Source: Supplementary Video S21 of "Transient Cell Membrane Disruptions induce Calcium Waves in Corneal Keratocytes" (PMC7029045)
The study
The authors use a multiphoton laser to make a small membrane disruption in one corneal stromal cell (keratocyte), in human or mouse cultures or in human corneal tissue, and record calcium in that cell and its neighbours under different media and drugs.

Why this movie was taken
It is the untreated control, in ordinary DMEM medium, for a mouse-cell series testing a gap junction blocker, an ATP-degrading enzyme and TRPV1/TRPM8 channel blockers. The cells are primary stromal cells from C57BL/6 mouse corneas, in culture, loaded with the calcium dye Cal-520-AM (green, brighter when calcium rises). The red circle marks the laser target on the source cell; the targeted region was 9 µm across, hit with a single full-power 820 nm pulse. The exact frame of the pulse is not stated. Single panel, 20x objective, 50 scans at 1 per second (about 50 s). No scale bar or clock.

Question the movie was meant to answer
In untreated mouse cells, does calcium change in the targeted cell and in other cells after the laser pulse, and if so where, when and for how long?

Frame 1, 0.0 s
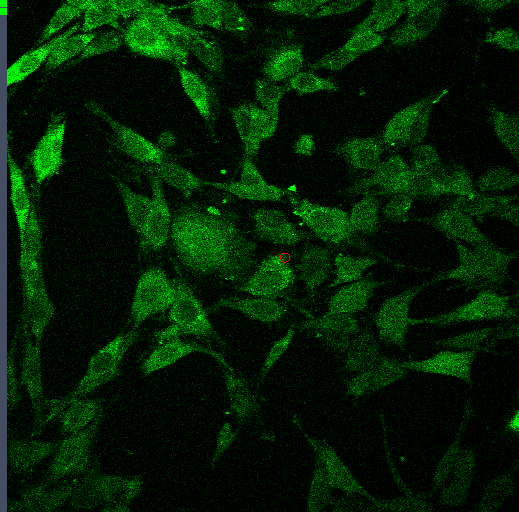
Mouse corneal stromal cells, grown here as a loose network of spindle-shaped and spread cells touching through bodies and thin processes, are probably at resting calcium. In the cornea, such cells maintain the collagen matrix and respond to injury. Cells generally hold cytosolic calcium near 100 nM, roughly ten thousand-fold below the medium, using plasma membrane and ER pumps, so a membrane breach would let calcium pour in down this gradient until the hole reseals. In other cell types, wounding also raises calcium in intact neighbours, by small messengers crossing gap junctions or by released ATP acting on purinergic receptors, often with release from the ER. This untreated control asks whether mouse stromal cells respond at all, and how far and how long.

The target is a compact cell, with the aimed region on its margin and several neighbours close by, some apparently touching it. Its Cal-520 signal is modest and comparable to many cells far away, and no bright zone surrounds the target, so there is no sign yet of a wound response. Cells differ in brightness, but Cal-520 is a single-wavelength dye, so dye loading and cell thickness could explain this as well as calcium; each cell's change from its own baseline is what will count.

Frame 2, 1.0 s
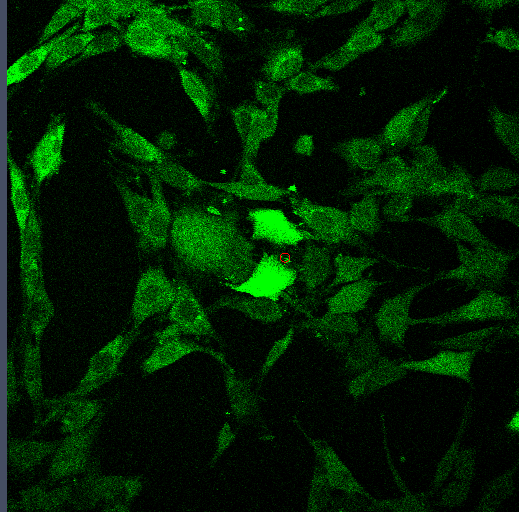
The pulse has evidently landed: within one scan, calcium has surged through the whole targeted cell and a second cell just across the narrow gap beside the wound. Cal-520 saturates across both bodies, so neither their peaks nor any internal gradient can be read. In the target, calcium influx through the breach, perhaps amplified by ER release, would explain so fast a rise. Its corner at the aimed region has lost signal, consistent with local damage or dye loss.

The second cell may have received a signal through gap junctions or nearby ATP, which could cross this short distance within a second. It may instead have been wounded directly, if a thin process lay under the beam. The comparably close cell on the target's other flank shows at most a slight rise, so the strong response is selective, though later responses remain possible. Weaker rises of about 20 to 30% appear at once in the large rounded cell, in a cell just beyond that flank cell and in one roughly 150 µm away, while some closer cells stay flat. Diffusing ATP could hardly cover the longest distance in a second, so a mechanical effect, coupling through unseen processes, spontaneous activity or a longer pause around the pulse are possible.

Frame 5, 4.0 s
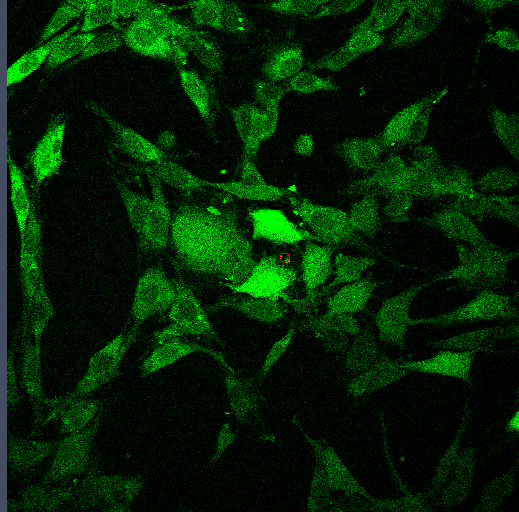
A calcium signal is now recruiting the close cell on the target's other flank, so what looked like selectivity at 1 s was partly delay. Its Cal-520 signal begins to rise around 2 to 3 s and is clearly raised across the whole body by 4 s. Small molecules such as ATP should diffuse this short distance in under a second, so the lag probably reflects receptor activation, IP3 production and ER release; messengers passing through gap junctions could also produce it. The large rounded cell brightens modestly, while most distant cells stay near baseline.

The target is already dimming, first on the side facing the wound, while the second early responder remains saturated. Calcium pumps may be clearing the target's load after resealing. However, an open breach should keep calcium highest nearby, so wound-side fading could instead mean dye leaking out or local cytoplasm being lost. The second cell's persistence suggests it retains its dye, though saturation could hide a partial decline.

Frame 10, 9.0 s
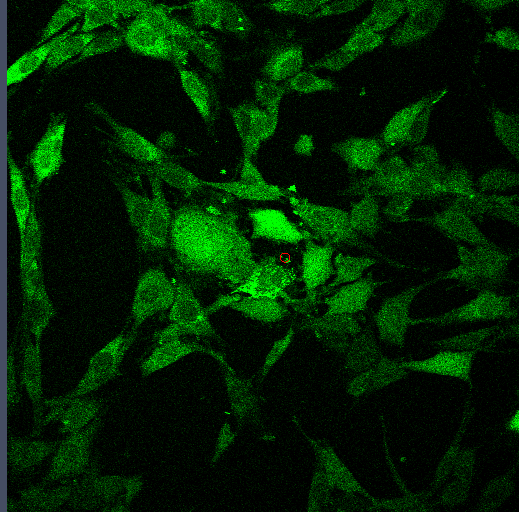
The calcium response is spreading outward while the wounded cell loses its cytosolic signal. Between 4 and 9 s, the large rounded cell brightens steadily, and the elongated cell just beyond the target rises from about 5 s. From 6 to 7 s, the near end of a slender process beside that cell also brightens. The flank neighbour stays raised and the second responder remains near saturation, so these are sustained elevations. Their staggered onsets fit a messenger moving outward, or differing cell sensitivities; ATP and gap junctions both remain possible. Beyond the second responder, the triangular cell starts to brighten weakly at 8 to 9 s, and a more distant cell does so more sharply at the same time, although other cells between stay dim. This hints at diffusible ATP acting on cells of unequal sensitivity, but spontaneous activity could look the same.

The target's smooth signal gives way to grains from about 7 s, brightest on the side away from the wound. Pumping alone should dim the cytosol evenly, so free dye is probably leaking through an unsealed membrane, leaving dye trapped in organelles such as mitochondria. This weakens the earlier idea of resealing and recovery.

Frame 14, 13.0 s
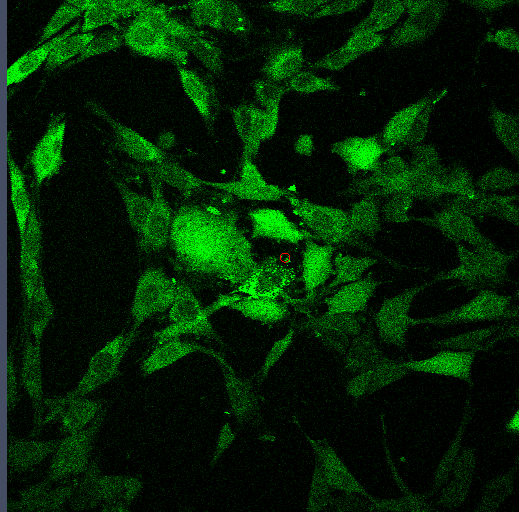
The calcium response is still recruiting intact cells, and their order does not follow distance alone. The distant cell flagged at 9 s climbs steadily to near saturation by 13 s, so its rise was no flicker. If the target circle is drawn to scale, it lies roughly 115 µm from the wound, a distance ATP could diffuse in about 10 s. The triangular cell beyond the second responder is closer, about 75 µm, yet it rose at nearly the same time and peaks more weakly at 12 s, while other cells in between stay dim. This patchiness fits a diffusing messenger read by cells with unequal receptor sensitivity, though gap junction routes through unseen processes, or spontaneous activity, remain possible.

Calcium also travels outward along the slender process beside the elongated cell: its near end rose first, its middle follows at about 10 s, and the spindle-shaped body it seems to join rises by 13 s. That is about 50 µm at roughly 10 µm per second, as expected of a regenerative wave of ER release within one cell, although an external messenger sweeping past could look similar. A slender cell beyond the triangular one starts to brighten. The elongated cell keeps rising, and the large rounded cell reaches a high plateau. The second responder dims slightly, perhaps as pumps begin clearing calcium. The target keeps losing its diffuse signal, leaving sharper grains, consistent with continuing dye leakage.

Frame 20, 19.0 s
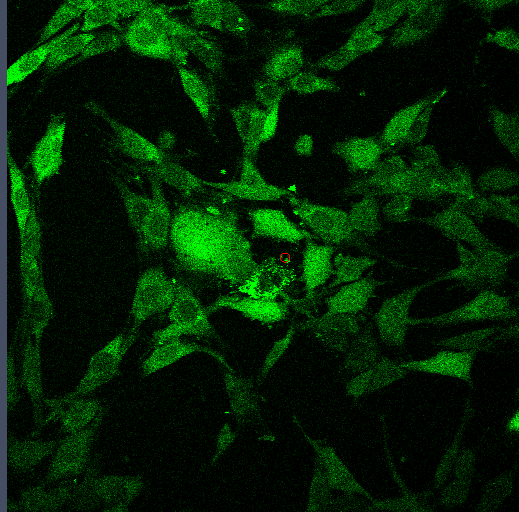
Recovery is now overtaking recruitment. The distant cell near saturation at 13 s starts dimming at about 14 to 15 s and has fallen halfway by 19 s; the triangular cell falls alongside it, and the second early responder also fades. They dim smoothly, without the target's grains, which suggests intact cells clearing calcium, probably through ER and plasma membrane pumps as the stimulus weakens. Near the wound the picture differs: the large rounded cell stays on its plateau, perhaps through continued ER release or calcium entry, and the elongated cell beyond the target is still climbing slowly. The spindle-shaped cell at the end of the slender process peaks at 15 to 17 s and begins to fall.

One cell is still joining: the slender cell beyond the triangular cell, which began to rise at about 12 to 13 s, peaks at about 16 s and is still bright at 19 s. It lies about as far from the wound as the distant responder, yet rises roughly 4 s later, so distance alone does not set timing. Its touching neighbour shows no matching rise, suggesting weak gap-junction spread there, though ATP is not proven. The target keeps its grains and does not regain cytosolic signal.

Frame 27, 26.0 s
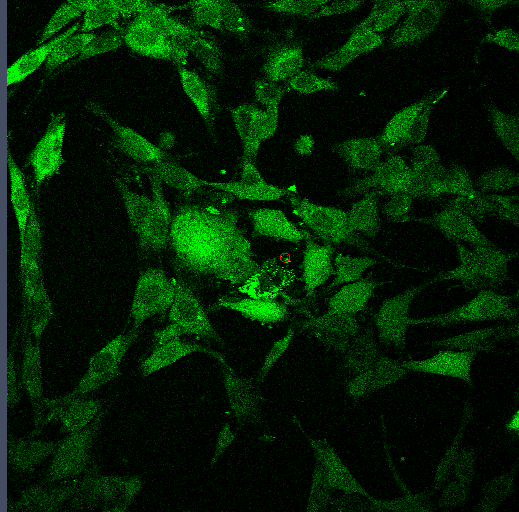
The more distant responders settle back to rest while cells near the wound stay raised, and no further cell is clearly recruited. The slender cell that joined last falls from about 19 s, remains visibly brighter than its touching neighbour at 22 s and is back at its starting level by about 26 s, so its transient lasted some 8 s at half height. The distant responder is also nearly back to its starting signal, and its nuclear outline is visible again. The second early responder declines more slowly. Unresponsive cells lose little, so bleaching does not explain these falls; ER and plasma membrane pumps probably now outpace release.

The elongated cell beside the target holds a plateau about four times its starting signal, and the large rounded cell has only just begun to decline. In astrocyte cultures, sustained rises near a poked cell need gap junctions while brief distant ones need extracellular ATP [PMC5640625]; the pattern here is similar, but this movie does not test either route. Store-operated entry could also hold near cells high. The target retains only grains around a dark area, probably its nucleus, with no cytosolic recovery, so continued dye loss still fits better than resealing.

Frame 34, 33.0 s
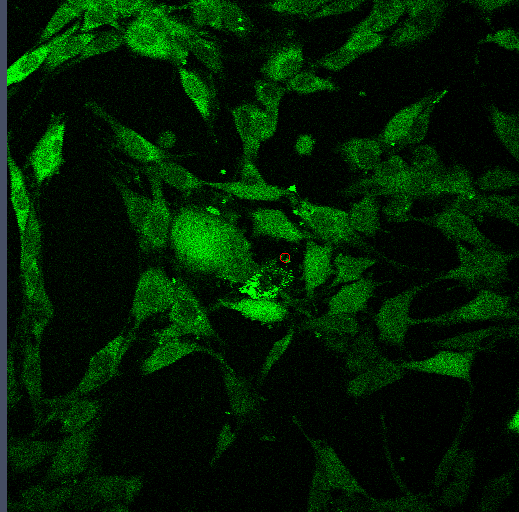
The cells around the wound are in a slow recovery phase, with no new recruitment and no second rise in any cell that has already responded. The two responders flanking the wound gap drift further down but remain at about two and three and a half times their starting signals. Both keep a smooth signal, so they have probably held their membranes and dye, which makes direct wounding of the second responder less likely. The large rounded cell, which held a plateau until about 22 s, now also declines, its brightest central region fading gradually.

The elongated cell beside the target remains the most strongly raised, with little loss some 28 s after its rise began. Such a long elevation probably needs continuing calcium entry or release that offsets the pumps, perhaps driven by material still leaking from the target, although unusually slow clearance would look similar. The target's grains persist around its dark centre and no cytosolic signal returns, so it still shows no recovery.

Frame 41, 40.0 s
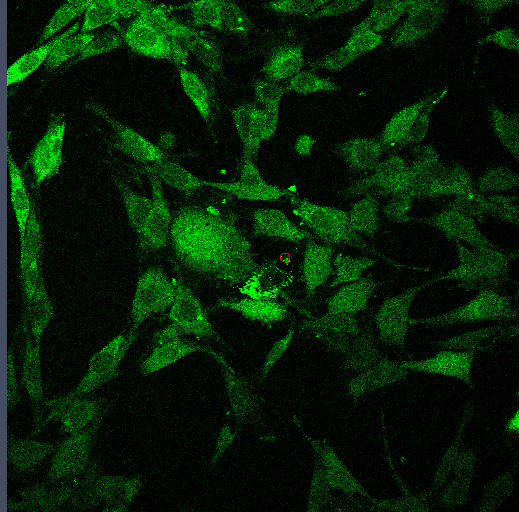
Recovery has now reached the last strongly raised neighbour. The elongated cell beside the target, on a plateau since about 20 s, dims gradually and smoothly between 33 and 40 s, though it still has about three times its starting signal. Its pumps probably now exceed calcium entry and release, perhaps because less messenger is reaching it from the target. The large rounded cell also keeps fading slowly. The two responders flanking the wound gap go on falling too, and neither is at rest: the second responder remains about 60% above its starting signal and the flank neighbour nearly threefold above. No new cell is recruited and none shows a second rise, so there is no sign of repeated oscillations.

The target still has no diffuse cytosolic signal. Its grains hold on the side away from the wound but become sparser around the dark centre and toward the wound. Those wound-side organelles may be losing calcium or trapped dye, though a slight focus shift could contribute. Either way, the wounded cell shows no recovery while its intact neighbours do.

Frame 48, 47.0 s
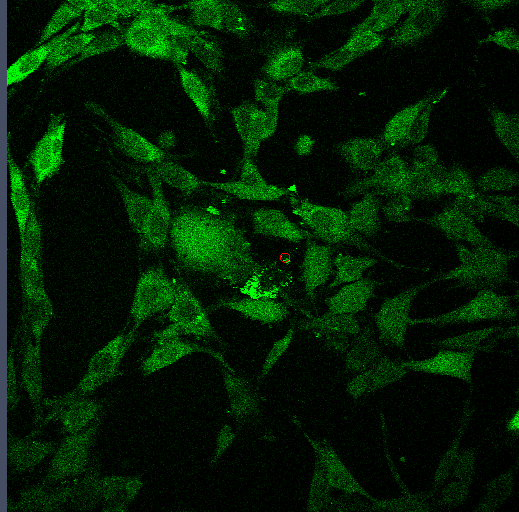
The cells near the wound are still recovering, and the elongated cell beside the target dims fastest. It keeps falling smoothly from 40 to 47 s, passing half of its peak rise at about 45 s, but still has more than twice its starting signal about 42 s after its rise began. Its pumps are probably still outpacing a weakening supply of calcium, and its smooth signal gives no sign of the dye loss seen in the target. The large rounded cell fades slowly toward its own starting brightness, still about 30% above it. The flank neighbour also remains more than twofold raised, although it now looks no brighter than cells that never responded, because it began dim; the second responder is nearer rest. No new or repeat rise is clear.

In the target, the grain cluster away from the wound and the dark centre barely change, while the sparse wound-side signal goes on fading slowly, consistent with continuing loss of dye or calcium there. Without cytosolic dye, the cell can no longer report its calcium, so this shows lasting damage but cannot tell us whether its membrane has since resealed.

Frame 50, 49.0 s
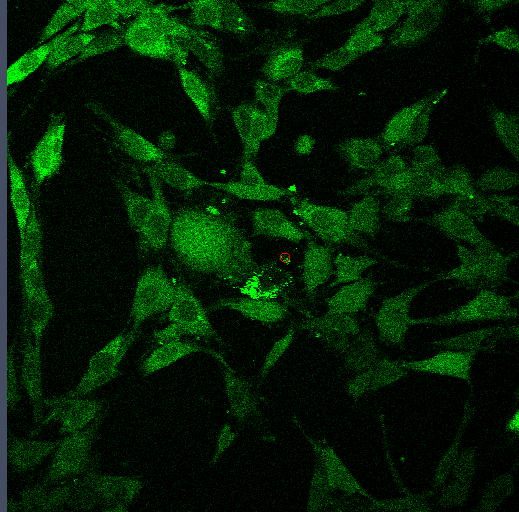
The recording ends with distant responders at rest and several cells near the wound still raised, with little change in the last two seconds beyond slight further dimming of the elongated cell beside the target. The distant, triangular and slender cells are at or slightly below their starting signals. The elongated cell and the flank neighbour remain at more than twice theirs, and the second responder and large rounded cell about 25 to 30% above. No repeat rise appears, so each clear responder made one transient, lasting at half height about 8 to 10 s in distant cells but over 20 to 35 s near the wound, with full recovery not recorded there.

The target keeps its grains and dark centre without regaining cytosolic dye, so its early fall in signal cannot be read as calcium recovery.

In this untreated culture, then, one wounded cell can signal to selected intact cells, near and distant. The patchy, delayed, brief distant responses lean toward a diffusing messenger such as ATP, and the sustained near ones leave room for gap junctions; this control alone cannot separate them, so the blocker and ATP-degrading conditions are needed.

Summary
Corneal stromal cells keep cytosolic calcium low, so a membrane breach lets calcium flood in, and the injured cell can alert intact neighbours. Here calcium surged by 1 s in the targeted cell and in a second cell across the wound gap, with weaker immediate rises of 20 to 30% in a few others. The flank neighbour followed at 2 to 4 s, the large rounded cell brightened progressively to about 12 s, and the elongated cell beside the target rose from about 5 s to a plateau at 20 to 25 s. A triangular cell about 75 µm away and a cell about 115 µm away rose together at 8 to 9 s, and a slender, similarly distant cell from 12 to 13 s. A rise also travelled along a slender process at about 10 µm per second. Many cells in between stayed quiet, as expected if a messenger, probably ATP, meets cells of unequal sensitivity, although gap junctions are not excluded. Distant responders returned to rest by about 26 s, while cells near the wound recovered slowly and several were still raised at 49 s. The target instead lost its diffuse Cal-520 signal, leaving grains from about 7 s, which suggests dye leakage rather than calcium recovery.

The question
Yes: calcium rises in the targeted cell and in selected other cells. The target surges by 1 s, but its later calcium is unreadable because cytosolic dye is lost (9 to 49 s). The close responders rise between 1 and 9 s. The distant cell rises at 9 s, peaks near 13 s, is halfway down at 19 s and near rest at 26 s; the slender cell peaks at 16 s and is back by about 26 s. The elongated cell and flank neighbour are still more than twice their starting signals at 49 s, and the second responder and large rounded cell about 25 to 30% above. The movie answers where and when clearly, but duration only partly: there is one pre-pulse frame, early peaks saturate, and recovery near the wound outlasts the recording.

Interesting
Response order does not follow distance alone. Two cells about equally far from the wound rise some 4 s apart, and the slender cell's touching neighbour stays quiet. A weak rise roughly 150 µm away within the first second is too fast for ordinary ATP diffusion. The pattern is clear, but its cause is not; receptor differences are my guess. Applying uniform ATP and then staining P2 receptors would test this, with unwounded recordings to exclude spontaneous activity.

Cells near the wound stay raised for over 20 to 35 s at half height, while distant ones last 8 to 10 s. In astrocytes, sustained near rises need gap junctions and brief far ones need ATP [PMC5640625]. The same division is possible here, as are longer messenger exposure or store-operated entry. I am confident of the timing, not the cause. Gap junction block, ATP degradation, removing external calcium and blocking Orai channels would separate them.

The target's grains outlast its cytosolic signal, and thin on the wound side while the far cluster holds. They may be dye held in mitochondria or other organelles, perhaps calcium-loaded. I am fairly sure of dye loss, less of the compartment. Organelle markers, a second inert cytosolic dye and propidium iodide entry would identify the grains and show whether the membrane reseals.

